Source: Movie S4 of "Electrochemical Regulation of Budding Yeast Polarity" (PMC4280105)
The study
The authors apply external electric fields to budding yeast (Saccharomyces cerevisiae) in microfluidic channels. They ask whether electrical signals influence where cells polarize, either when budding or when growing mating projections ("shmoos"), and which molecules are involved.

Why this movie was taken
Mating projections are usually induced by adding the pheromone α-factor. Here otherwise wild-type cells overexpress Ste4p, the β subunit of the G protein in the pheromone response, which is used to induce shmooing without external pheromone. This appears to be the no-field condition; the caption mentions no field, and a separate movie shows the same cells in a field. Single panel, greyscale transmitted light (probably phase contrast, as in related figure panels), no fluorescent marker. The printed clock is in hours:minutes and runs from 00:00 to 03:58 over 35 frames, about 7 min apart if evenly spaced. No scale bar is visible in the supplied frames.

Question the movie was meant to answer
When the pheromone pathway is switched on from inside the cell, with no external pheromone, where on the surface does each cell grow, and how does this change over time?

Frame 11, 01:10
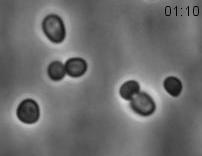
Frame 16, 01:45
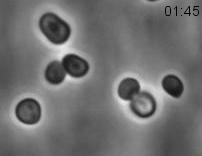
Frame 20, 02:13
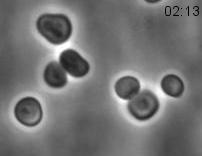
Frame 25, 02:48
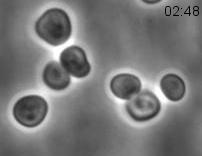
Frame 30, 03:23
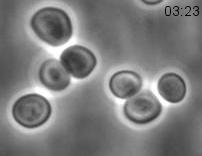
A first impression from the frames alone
Growth sites move persistently around the outline, with both rotational senses among cells. Frames: the top cell's growth peak passes through neighbouring sectors in order (lower end, right flank, upper right, top, upper left) over about 2.5 h before partly backtracking. The middle pair's right-hand cell, the right pair's upper cell and the far-right cell go round the opposite way. Inference: a memoryless patch should reverse often, so long one-way runs suggest that recently used cortex is temporarily unfavourable, for example through dilution by new membrane, endocytic removal or local negative feedback. The mixed senses argue against a fixed cellular chirality or a shared flow cue.

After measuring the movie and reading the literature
Some yeast growth sites slide around the cell
In yeast cells whose mating pathway is switched on from inside, with no electric field, the growing spot slid one way around the edge for about two hours in 2 of 7 cells, once in each sense, while 2 others went one way and then back and 3 gave no sustained one-way track.

The first reader proposed that growth sites travel one way around these yeast cells, in both senses. That holds for 2 of 7 cells. The tests that its explanation needs, a Cdc42 marker, wall labelling, perturbation and a large no-field sample, cannot be run on this movie.

Seven cells were outlined and outline advance was mapped against angle. In the top cell one growth zone sweeps counter-clockwise by about 200 degrees in 2.4 h and then backs up by about 30. In the middle pair's right cell it sweeps about 100-135 degrees clockwise. The right pair's upper cell goes counter-clockwise by 92 degrees and then clockwise by 105. The far-right cell goes weakly counter-clockwise by 177 and then clockwise by 146 with a jump. The other three give no sustained or reliable track. Single cells use both senses, which fits no fixed handedness, but seven cells cannot settle it.

Is there directional memory? In the four named cells 30 of 39 successive steps keep their sign (p = 0.0005), but the steps are not independent, and one of the four is at chance. Total excursion beats a shuffled walk in 1 of 4 cells. Memory is likely in the top cell and probable in the middle one, and it is not shown for the group.

Is the cell turning? New lobes fill notches beside old poles that hardly move. Against this, interior texture turns in the same sense as growth in both long-run cells, and the top cell's lowest point slides about 7 px. Vacuoles following the new shape would explain the texture (inference). Rotation is not excluded in the two reversing cells.

In a field, the same strain grows at the anode side in 5 of 5 outlined cells. Wild-type cells in pheromone and a field keep a projection. No second no-field movie exists here.

Best explanation: an unpinned polarity site wanders with some memory. Why it keeps direction is untested.

The wandering is the authors' own result: the caption says cells fail to stabilize polarity and grow successive shmoos all around the surface, and Fig 1F marks the shifting sites. The nearest paper opened, PMC10569529, credits vesicle-driven feedback with persistent movement of the yeast polarity site; PMC8315557 credits dilution with wandering; PMC9027094 has mobile sites after internal activation. The primary papers could not be opened. What is left as new is the measured tracks, so this is a known behaviour seen in outline.

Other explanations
1. Unbiased random walk, made smooth by slow lobe growth. For: excursion test not significant in 3 of 4 cells, rpU at chance. Against: top and midR mostly keep sign at lags 2, 3 and 4. About 0.3. A simulated walk with realistic lobe smoothing was not run.
2. Whole-cell rotation of a fixed growth site. For: interior texture turns +132 deg in top and -76 in midR, in the same sense as the growth; top's lowest point slides 7 px; the top cell's long axis tilts early. Against: notches fill beside old poles that stay nearly fixed. About 0.07 as the main cause in top and midR; not excluded in the rounder far cell and in rpU.
3. Mechanical guidance by neighbours, agarose, or old wall. For: midR, midL, rpU and rpL touch another cell. Against: the top cell has no touching partner early in its sweep. About 0.2 as a contributor; not tested.
4. Successive adjacent sites instead of one sliding patch. For: the caption says 'successive shmoos'; jumps in midL and far. Against: continuous bands in top and midR. About 0.25; outline growth cannot fully separate these.
5. Artefact of drift, focus or tracing. Drift is tiny. Below 0.03 for top and midR; likely matters in rpL and at contacts.

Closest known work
Nearest opened: PMC10569529 (passages), which says Ghose et al. 'showed that actin-mediated negative feedback via stochastic vesicle delivery promotes persistent movement of a single stable polarity site'. Same: persistent movement of a yeast polarity site and a negative-feedback cause. Different: a modelling statement, not Ste4p overexpression or growth outlines.
PMC8315557 (opened, passages): vesicle delivery 'dilutes the polarity cluster and induces wandering motion'; the same dilution idea, in a modelling paper.
PMC9027094 (opened, passages): Ste5-CTM cells activated without pheromone have a mobile polarity site followed with Spa2. Same: internal activation, mobile site. Different: other activator, fluorescent marker, focus on guidance by a partner.
PMC4280105 (source, opened): same movie, instability stated.
Tried but not available: PMC7346724, PMC3543483, PMC8179161. Nern and Arkowitz 2000: title only in a reference list, not read; it may contain a closer precedent.
Left as new: only the measured tracks, that is one approximately 200 deg one-way sweep of wall growth, one of about 100-135 deg the other way, and two reversals.

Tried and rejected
Drift as the cause: rejected. Rotation as the main cause in top and midR: disfavoured by notch filling and nearly fixed poles, although interior texture co-rotates. Rigid fits: unstable for near-round cells. rpU and far circling one way opposite to top: rejected, both go CCW first and then CW. Excursion test: passed by top only. rpL's automatic 236 deg run: discarded as untrackable. S5 as a strict persistence null: not usable, since steps are about 1-2 px per 32 min and peaks at the opposite end appear in 2 of 5 cells. Search for wandering caps in germinating spores: only bacterial papers.

